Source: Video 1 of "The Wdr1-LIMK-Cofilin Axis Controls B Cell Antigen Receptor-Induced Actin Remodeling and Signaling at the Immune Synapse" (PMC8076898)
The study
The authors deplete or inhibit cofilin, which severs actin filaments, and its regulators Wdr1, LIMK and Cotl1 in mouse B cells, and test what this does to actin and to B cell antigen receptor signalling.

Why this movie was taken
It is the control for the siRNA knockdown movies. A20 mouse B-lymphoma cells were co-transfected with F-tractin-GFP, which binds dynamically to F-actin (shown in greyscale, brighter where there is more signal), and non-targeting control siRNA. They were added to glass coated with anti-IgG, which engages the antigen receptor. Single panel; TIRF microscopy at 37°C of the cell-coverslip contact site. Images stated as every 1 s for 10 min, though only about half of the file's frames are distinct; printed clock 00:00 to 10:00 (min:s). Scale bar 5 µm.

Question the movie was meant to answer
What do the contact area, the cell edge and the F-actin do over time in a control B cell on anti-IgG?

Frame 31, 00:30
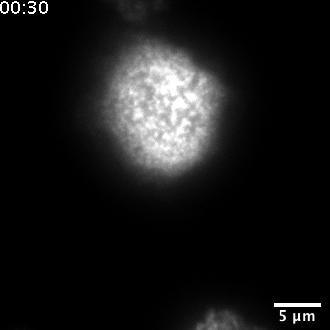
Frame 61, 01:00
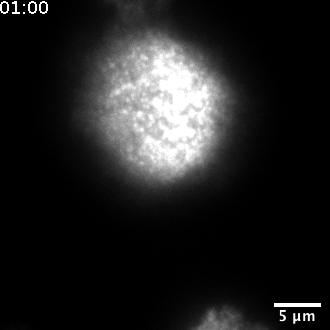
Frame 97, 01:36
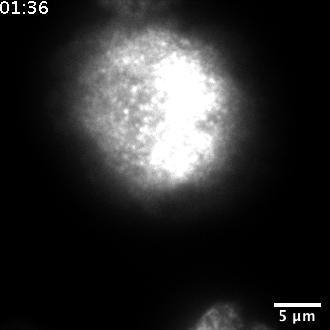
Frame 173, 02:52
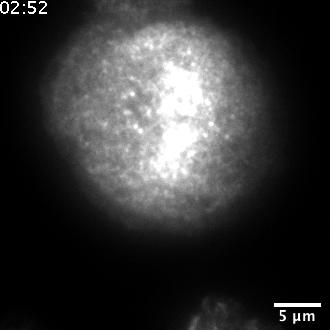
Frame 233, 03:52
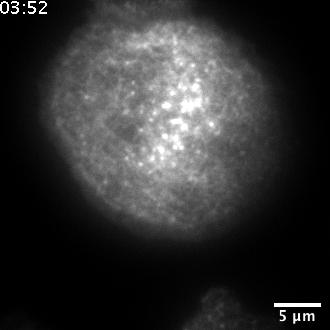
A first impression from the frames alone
A transient one-sided F-actin surge that peaks during fast spreading, then breaks up into discrete foci. Frames: F-tractin patches merge from about 00:44 into a dense band by 01:36-02:00. The band narrows from about 02:16, splits in two by 02:52 and is scattered puncta by 03:52, while the contact keeps enlarging. The background leads one to expect a mesh that clears into a ring, not a lopsided rise and fall lasting about three minutes. Inference: this could be a pulse of receptor-driven assembly followed by delayed disassembly, with the subunits released for growth at the edge. It could also be the old cortex of a tilted cell compacting and then being dismantled. Local loss while other mesh keeps its signal argues against bleaching alone. Saturation hides the true peak, and closer membrane approach could mimic extra actin.

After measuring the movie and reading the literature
Actin brightens then fades; off-centre clump persists
As one control B cell spreads on anti-receptor glass, the actin signal over its first footprint rises for about two minutes and then fades on both sides alike, while one side becomes brighter in the first minutes and stays so, and the apparent band that narrows and breaks into dots is largely an overexposed patch fading below the display limit.

What could not be tested comes first: there is no membrane dye, no unsaturated raw file, no bleaching control, and one cell per condition. The cause of the signal change is untested.

A control A20 B cell lands on anti-IgG and spreads quickly. The first reader saw a one-sided F-actin band surge and then break into foci. Part of this is real. Over the fixed first footprint the signal peaks at about 114 s, near the fastest spreading (104 s), and falls to a quarter of the peak by 10 min. The rise is on both sides; the little-clipped left half peaks at 112 s, though the right gains more. The halves start equal (1.04), reach 1.4-1.5 by 200-260 s, and the bias then stays (1.57 at 600 s). A fit with no chosen axis agrees. So the one-sidedness is acquired and lasting in this cell, not transient.

The narrowing and splitting are largely display. About nine tenths of the right half is clipped near the peak. Brightening the 300 s frame and clipping it gives the clipped area within about 20% at 180-220 s. This fits less well at 100 s, overshoots with a 340 s reference, and does not match individual clumps, which turn over. Spots exist in frame 1 and vanish only where clipped, so the foci cannot be dated.

Repeats: rise then large loss occurs in 2 of 2 controls and 0 of 3 perturbed cells. A strong bias that lasts occurs in 1 of 2 controls; in DMSO it peaks at 360 s and has faded by 520 s. Some steady bias exists in 5 of 5 cells, so bias itself is ordinary.

Assembly followed by clearance is the best reading, but it is inferred. Supplementary Figure 1 and Figure 2 support a need for cofilin and Wdr1; the same figures show more clearance under LIMKi3, against the LIMKi3 movie. Bleaching probably contributes: both halves fade similarly and neighbours fade. The nearly steady lower lamella argues that it is not everything. A neighbour that also peaks early, and correlates at 0.42 with the right half, leaves a small shared component possible. The bright side's edge is slightly slower, so feeding of the edge has no direct support.

Figure 4A displays the fading streak without discussing it in the passages found. The time course is reviewed, and foci behind the lamellipodium are established. What is left is a lasting bias in one unusually large cell: low interest.

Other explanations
1. Clipping: a large contributor to the described look (about 90%), sole cause about 10%. Against as sole cause: ratios of 1.4-1.7 in little-clipped or unclipped frames from 240 s, dipole 0.39-0.53 with no clipping from 300 s.
2. Bleaching: part of the fall about 60%, sole cause about 15%. For: similar decay on both halves; neighbours fade (top 71 to 42, bottom 33 to 26, 200 to 600 s). Against: near-steady lower lamella, movies that hold signal; both could be rescued by fresh probe or by different laser power.
3. Membrane closer on the right: about 20%, untested. A static illumination stripe is disfavoured (ratio 1.04 at 0 s; not in all rows at 420 s).
4. Slow focus or lamp change: under 10%. Fast residuals of left, right and far regions are uncorrelated (-0.16 to -0.03), but right and lower neighbour correlate at 0.42, and that neighbour peaks early too (about 80 s), which speaks against fully dismissing a shared component.
5. Local pulse that feeds the edge: about 10%. For: extra rise on the right during fast spreading. Against: equal fractional fading on both halves; bright-side edge slightly slower.
6. Old cortex of a tilted cell: about 15%. For: slower, notched flank. Against: halves equal at 0 s.

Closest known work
Nearest: PMC10715734 (opened by passage): splenic B cells, TIRF; inner actin foci in over 60% of cells at 4 min, under 20% at 2 min, arising behind lamellipodia via N-WASP/Arp2/3. Same: foci behind the front within minutes. Differs: ring-like, in contracting cells; here off-centre while area still grows.
PMC8076898 (source, opened): same movie; actin clearance needing cofilin and Wdr1; bias not described.
PMC7890359 (opened by passage): review stating an initial synaptic F-actin increase, then central decrease; the nearest statement of the time course.
PMC6591008 (opened by passage): A20 F-Tractin-GFP on anti-IgG; ring, depleted centre; coverslip spreading called predominantly symmetrical.
PMC6917489 (opened by passage): foci and fibres turning over across the synapse on membrane sheets.
PMC10705906 (opened by passage): puncta in the depleted centre of A20 cells.
PMC7049817 (opened by passage): T cells; foci sustain symmetry; no matching surge.
Left as new: only a lasting off-centre bias in one cell.

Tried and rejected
Rectangular regions (ratio 1.5 already at 0 s): the left box included the cell edge; replaced by a fixed eroded footprint. Hand-chosen left/right axis: checked with an axis-free dipole, which gives the same trend with slightly lower half-ratios (1.44 at 300 s). Memory of the bias as special to this cell: rejected, direction is steady in 5 of 5 cells. Static illumination stripe and fast lamp flicker: disfavoured. Repeated frames: none among 301 kept frames. Strong edge stall: only a modest lag. Whole-contact centroid offset: clipping-sensitive, at most 0.054 in the main movie. Recovering unsaturated values from Figure 4A: not done, inspected by eye only.

